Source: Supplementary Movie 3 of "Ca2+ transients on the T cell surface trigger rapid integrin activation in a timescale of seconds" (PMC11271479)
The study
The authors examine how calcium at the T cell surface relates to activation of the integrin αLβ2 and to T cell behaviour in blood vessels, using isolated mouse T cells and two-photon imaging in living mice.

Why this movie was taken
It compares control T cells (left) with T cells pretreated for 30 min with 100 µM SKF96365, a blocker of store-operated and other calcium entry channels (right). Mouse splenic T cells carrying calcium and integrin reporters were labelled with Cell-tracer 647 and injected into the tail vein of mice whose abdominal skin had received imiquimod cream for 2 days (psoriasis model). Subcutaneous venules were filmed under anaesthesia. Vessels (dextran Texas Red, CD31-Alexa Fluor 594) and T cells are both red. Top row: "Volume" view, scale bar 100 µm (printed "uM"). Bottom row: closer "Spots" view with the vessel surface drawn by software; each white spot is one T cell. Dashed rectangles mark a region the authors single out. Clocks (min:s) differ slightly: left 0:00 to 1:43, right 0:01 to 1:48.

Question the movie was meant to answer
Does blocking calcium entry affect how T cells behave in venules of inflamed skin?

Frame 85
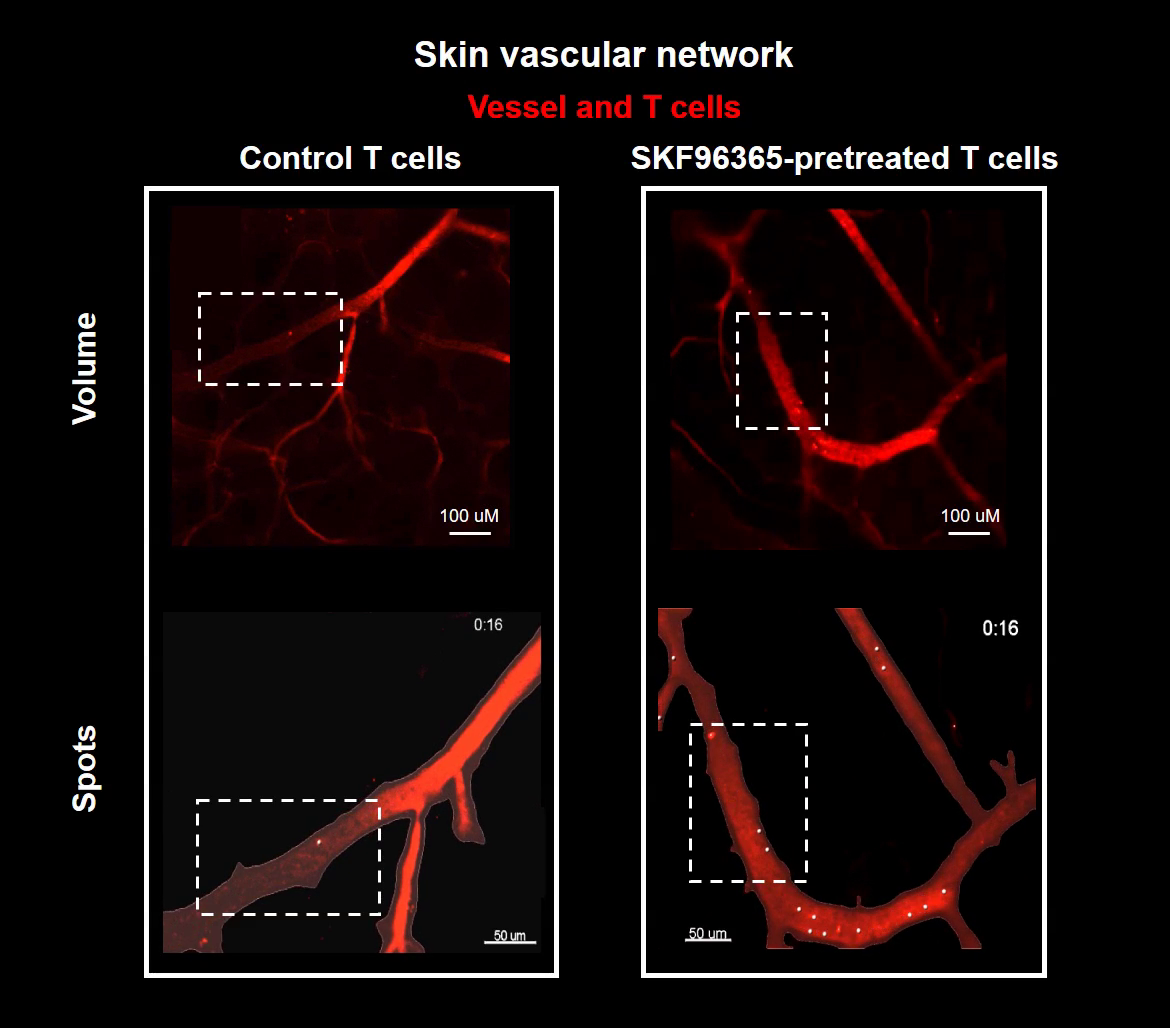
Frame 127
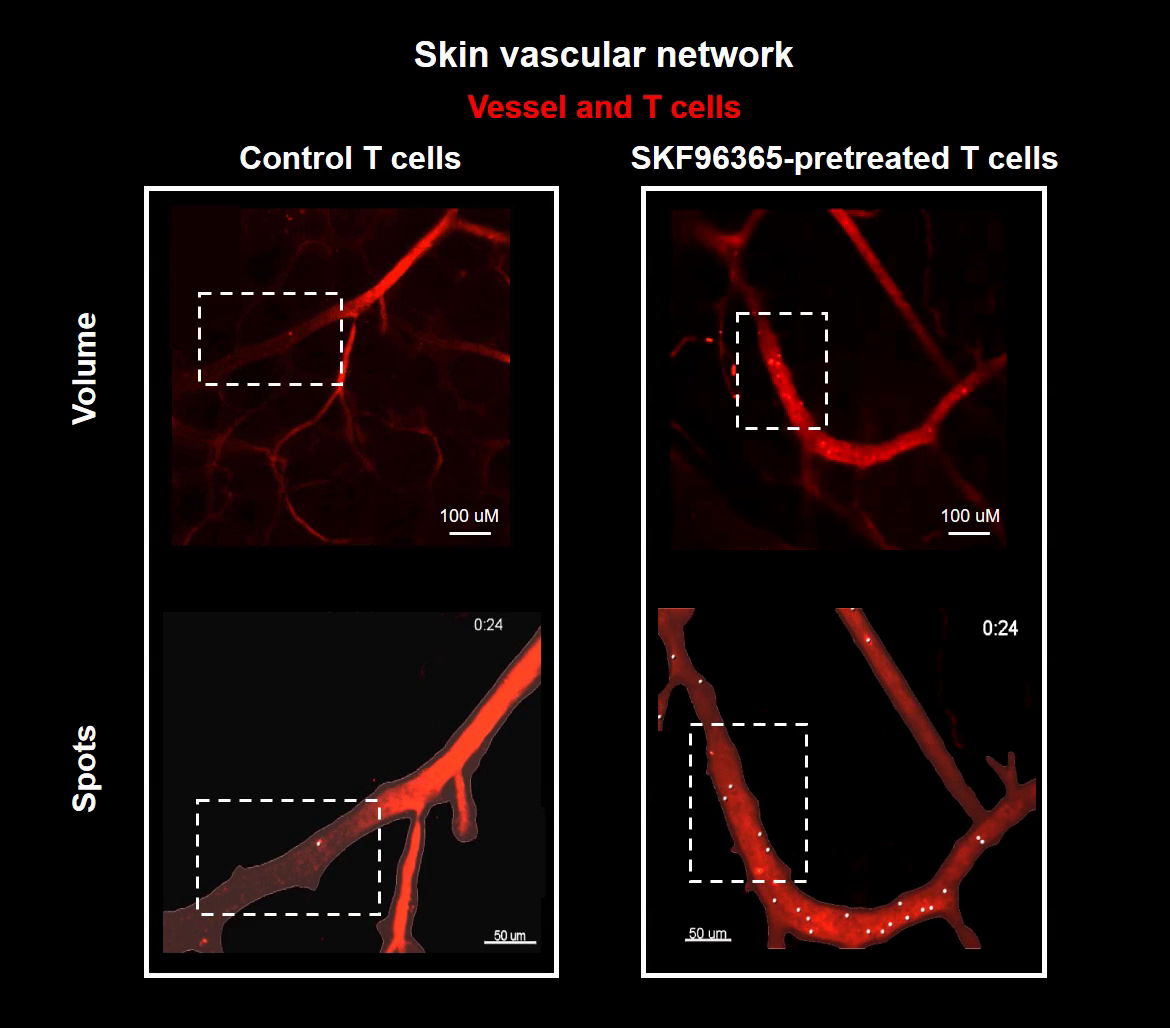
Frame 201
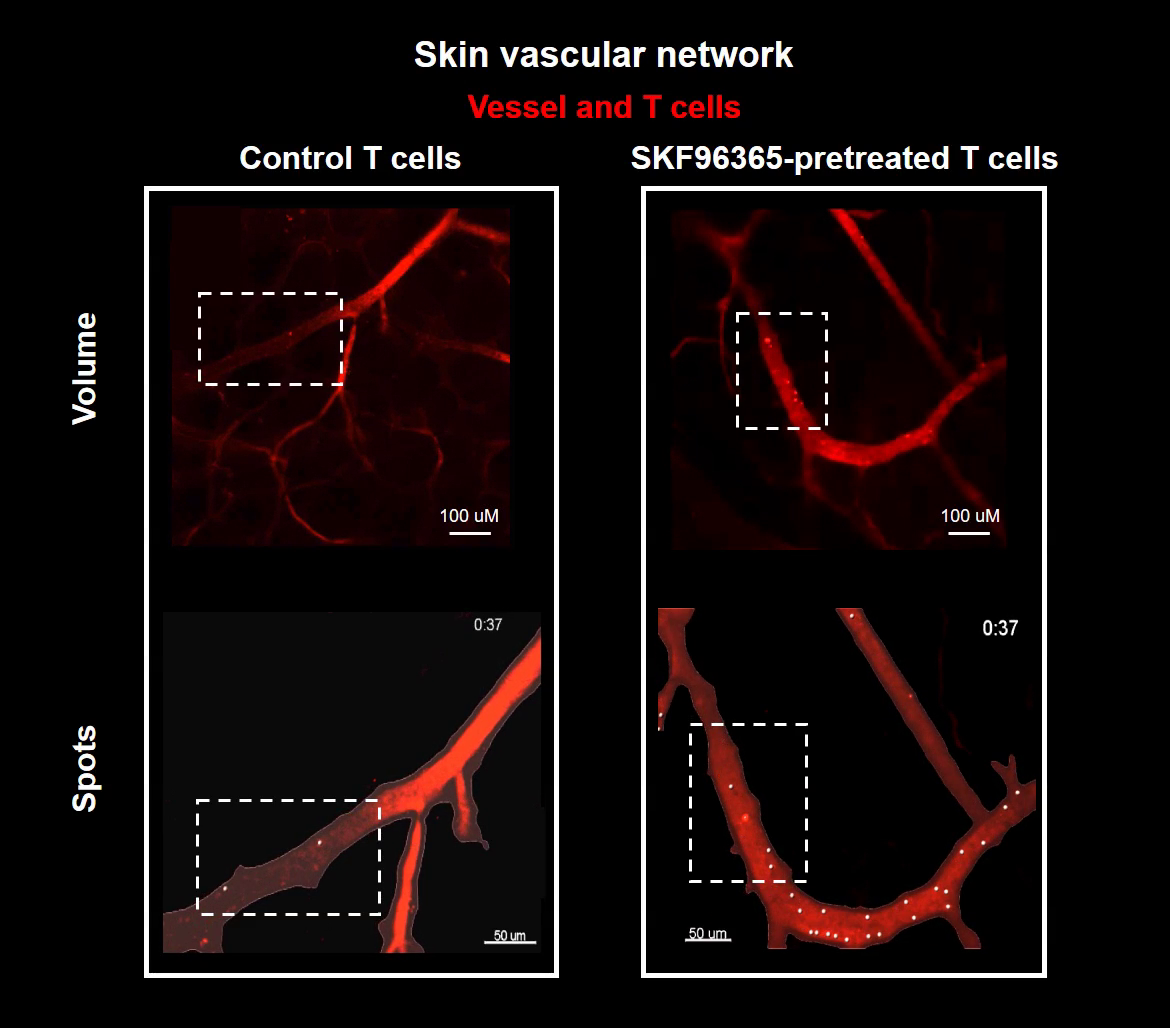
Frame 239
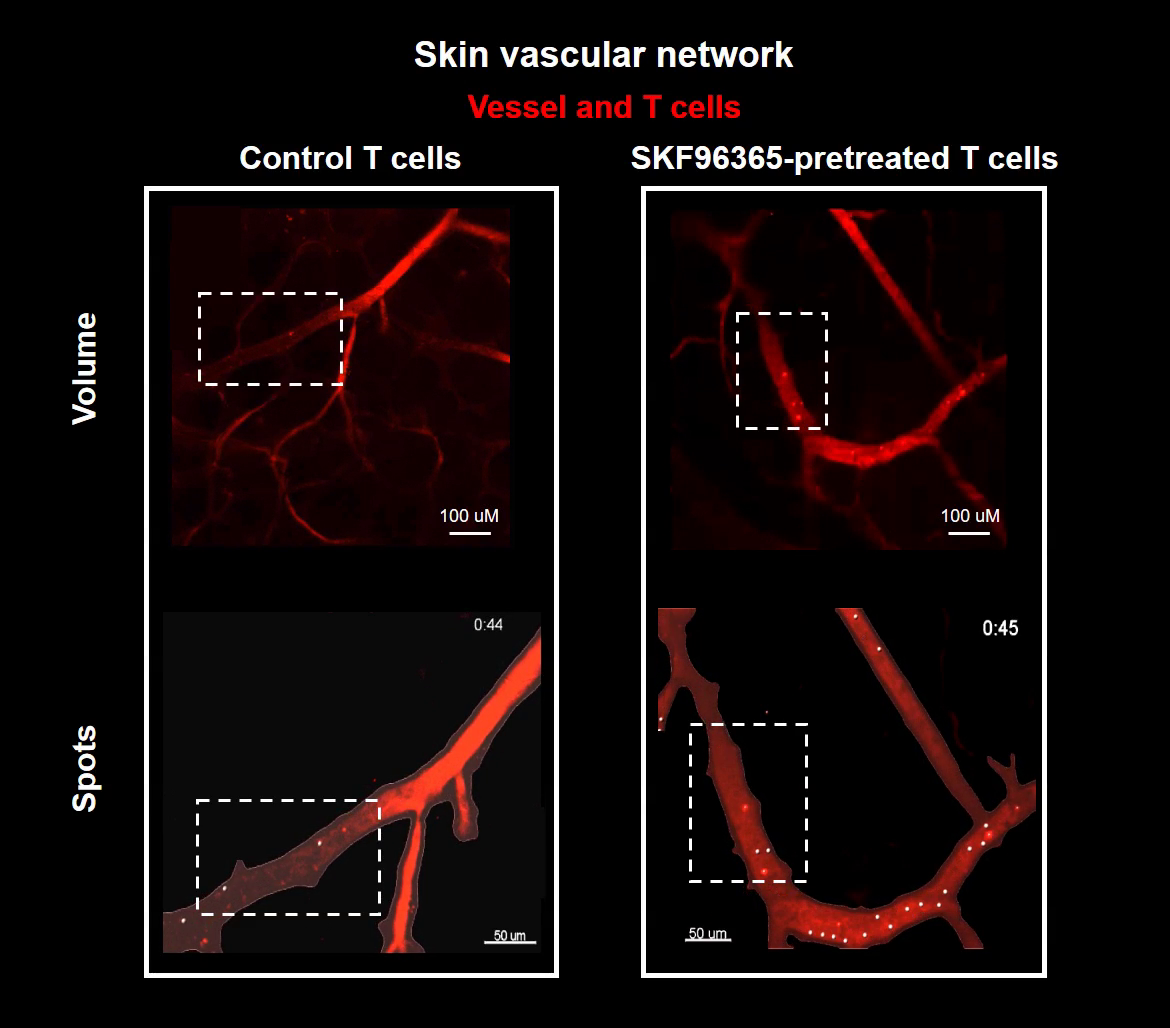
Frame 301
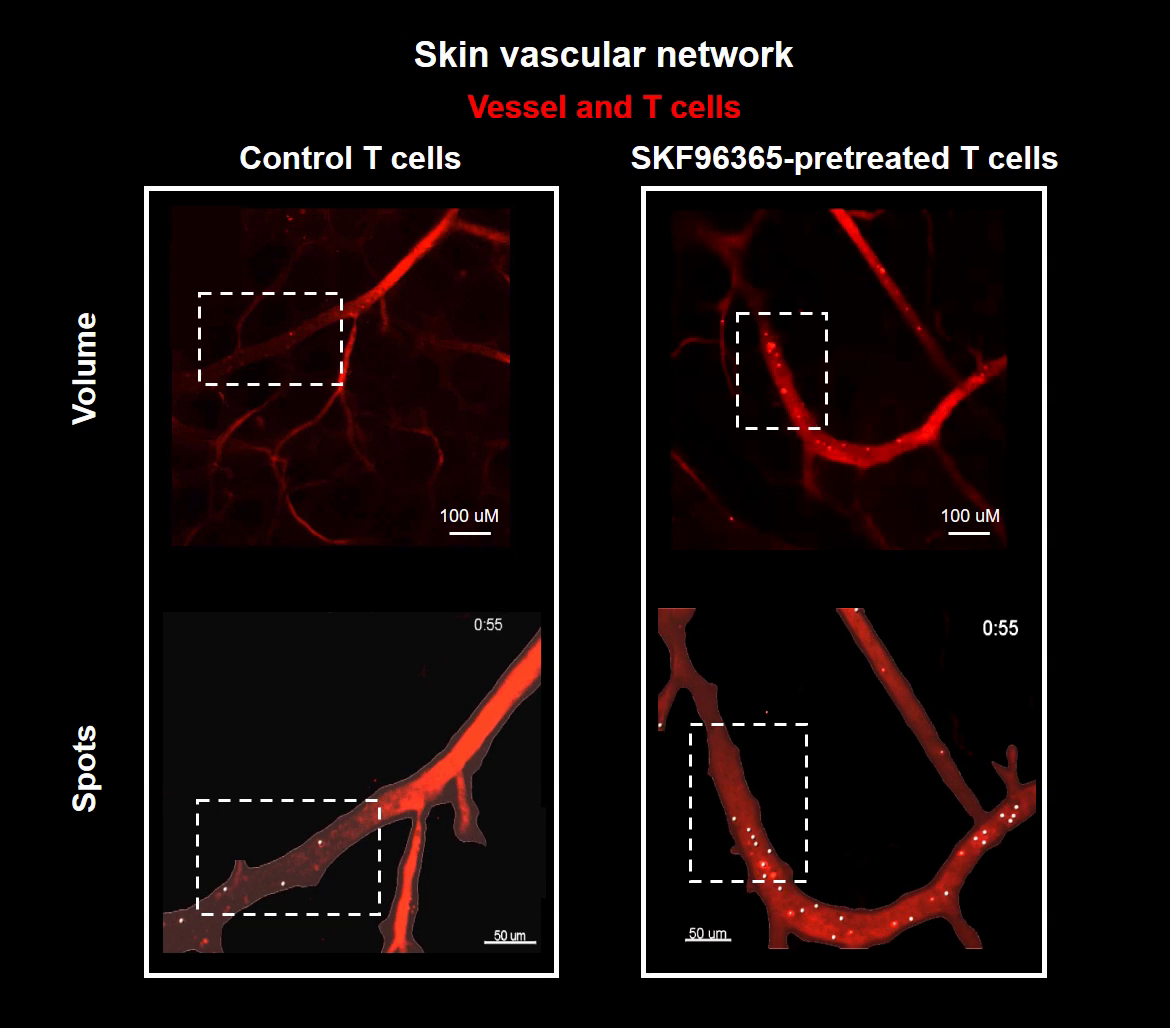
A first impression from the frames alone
Stationary control cells brighten in place for tens of seconds before they are marked. Seen in the frames and earlier notes: most cells marked late in the box were already dimly visible at the same sites and brightened smoothly. The rise from one marked cell at 0:24 to about nine is therefore not a capture curve. Inference: the wall may be moving into focus. Alternatively the cells may be flattening, taking up dextran or rising toward the imaged plane. Flattening after arrest would be a real post-arrest step and could depend on integrin.

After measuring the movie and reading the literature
Stuck T cells brighten, probably from focus drift
In this control movie, six of the seven stuck T cells that could be tested were already dimly visible 10-20 seconds before being marked, and nearby tissue brightens and fades at the same time, so a drifting focal plane, not only fresh capture, probably explains why the marked cells increase.

The crucial test, CD31 alone, cannot be run because vessel and cell dyes share one red channel, and no axial data exist. What follows is inference from landmarks in one field.

The observation is real. In the marker-free Volume panel, 9 of 9 chosen held sites brighten together over about 80 s (median r 0.92), in raw brightness too. Of seven marked sites tested, six already stood out from at least 96% of empty vessel pixels 10-20 s before being marked; E did not. A ramp fits better than a step in 8 of 8. The sites were picked for being bright late; an unbiased count in the boxed vessel gives 11 of 17 rising. So the rise in marks largely reflects when dim cells cross the detection threshold, and cannot be read as a capture curve.

The likely cause is drift through focus. Outside the boxed vessel, tissue puncta change both ways (5 up, 5 down, 3 flat); the best risers follow the cells (r 0.88-0.98) beside neighbours that fade (r -0.90), although 8 of 14 puncta pass neither cut-off. Three vessels brighten then fade, and two other structures keep rising. The field slides smoothly in two of three regions. Plasma dims as wall cells brighten, and the one cell present from the start peaks and declines. Flattening, dye uptake or a gain change would not produce opposite changes in tissue. Cells rise more consistently than tissue does, but not significantly so (p = 0.27); some genuine capture may be mixed in. Spot narrowing is uneven and absent in the reference puncta, so I give it little weight.

Movie 1 shows a similar pattern: 4 of 4 boxed Em510 puncta rise, and so do 7 of 15 outside strongly, while six mainly lower-right ones are flat or fall. Some outside puncta may be T cells in other vessels. Fat-cell size and lateral shift did not show drift there, so drift in Movie 1 is likely but less secure. It cannot by itself explain a ratio change in Fig. 8.

Fig. 9b uses 0:00 and 1:36 of this movie, and extravascular objects appear only in the later control image. Those two images probably sample different depths. Whether the other movies behind Fig. 9c are affected is untested, and SKF was not comparable. The hazard itself is known (PMC7187339).

Verdict: true observation; probably an ordinary focus artefact. The reader's focus option is supported, the flattening option is not.

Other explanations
1. Flattening or spreading after arrest: about 4% as main cause. It predicts cell-by-cell timing and no matching change in tissue; both fail. Axial flattening was not measured, so a small part is not excluded.
2. Dextran uptake: about 1%. Plasma dims, and tissue puncta both rise and fall.
3. Plasma clearing unmasks cells: contributes to contrast, but raw brightness rises in 9 of 9; about 2% as main cause.
4. True sequential capture: about 8% as main cause. Precursors in 6 of 7 speak against it; E (1 of 7) is compatible, though its trace fits a ramp better than a step, so even odds for E.
5. Laser or display gain: under 1% alone, because of opposite changes.
6. A clot or leak could explain the growing body below the box, but not capillaries that brighten then fade. Changing dye filling or flow could explain some capillaries, but not tissue puncta.

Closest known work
Nearest opened: PMC7187339, a review of motion artefacts in multiphoton intravital imaging, stating that small XY or Z disturbances mislead and create false positives. Same mechanism; it does not concern counts of arrested T cells in the passages read. What is left is only that this particular movie is affected.
PMC7318612, abstract only: axial motion in single-plane two-photon imaging of synapses, corrected with a reference volume; same artefact, other tissue.
PMC3543396, abstract only: filtering movement artefacts in two-photon intravital imaging.
PMC6471475, abstract only: neutrophils flatten on endothelium; the biological rival, another cell type.
PMC11271479 (source, opened): same movie, focus not discussed in passages read.

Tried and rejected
Spots-to-Volume scaling by correlation was poor; affine used instead. Spots-panel contrast was affected by markers. Held-puncta count in both boxes was inconclusive: control rose 10 to 21, SKF fell 26 to 11, with SKF plasma 2-3 times brighter. Fat-cell scaling in Movie 1 showed no consistent size trend, so it does not support drift there; lateral shift there was near zero. Spot width dropped as a main argument. First clustering run mis-sliced and discarded.

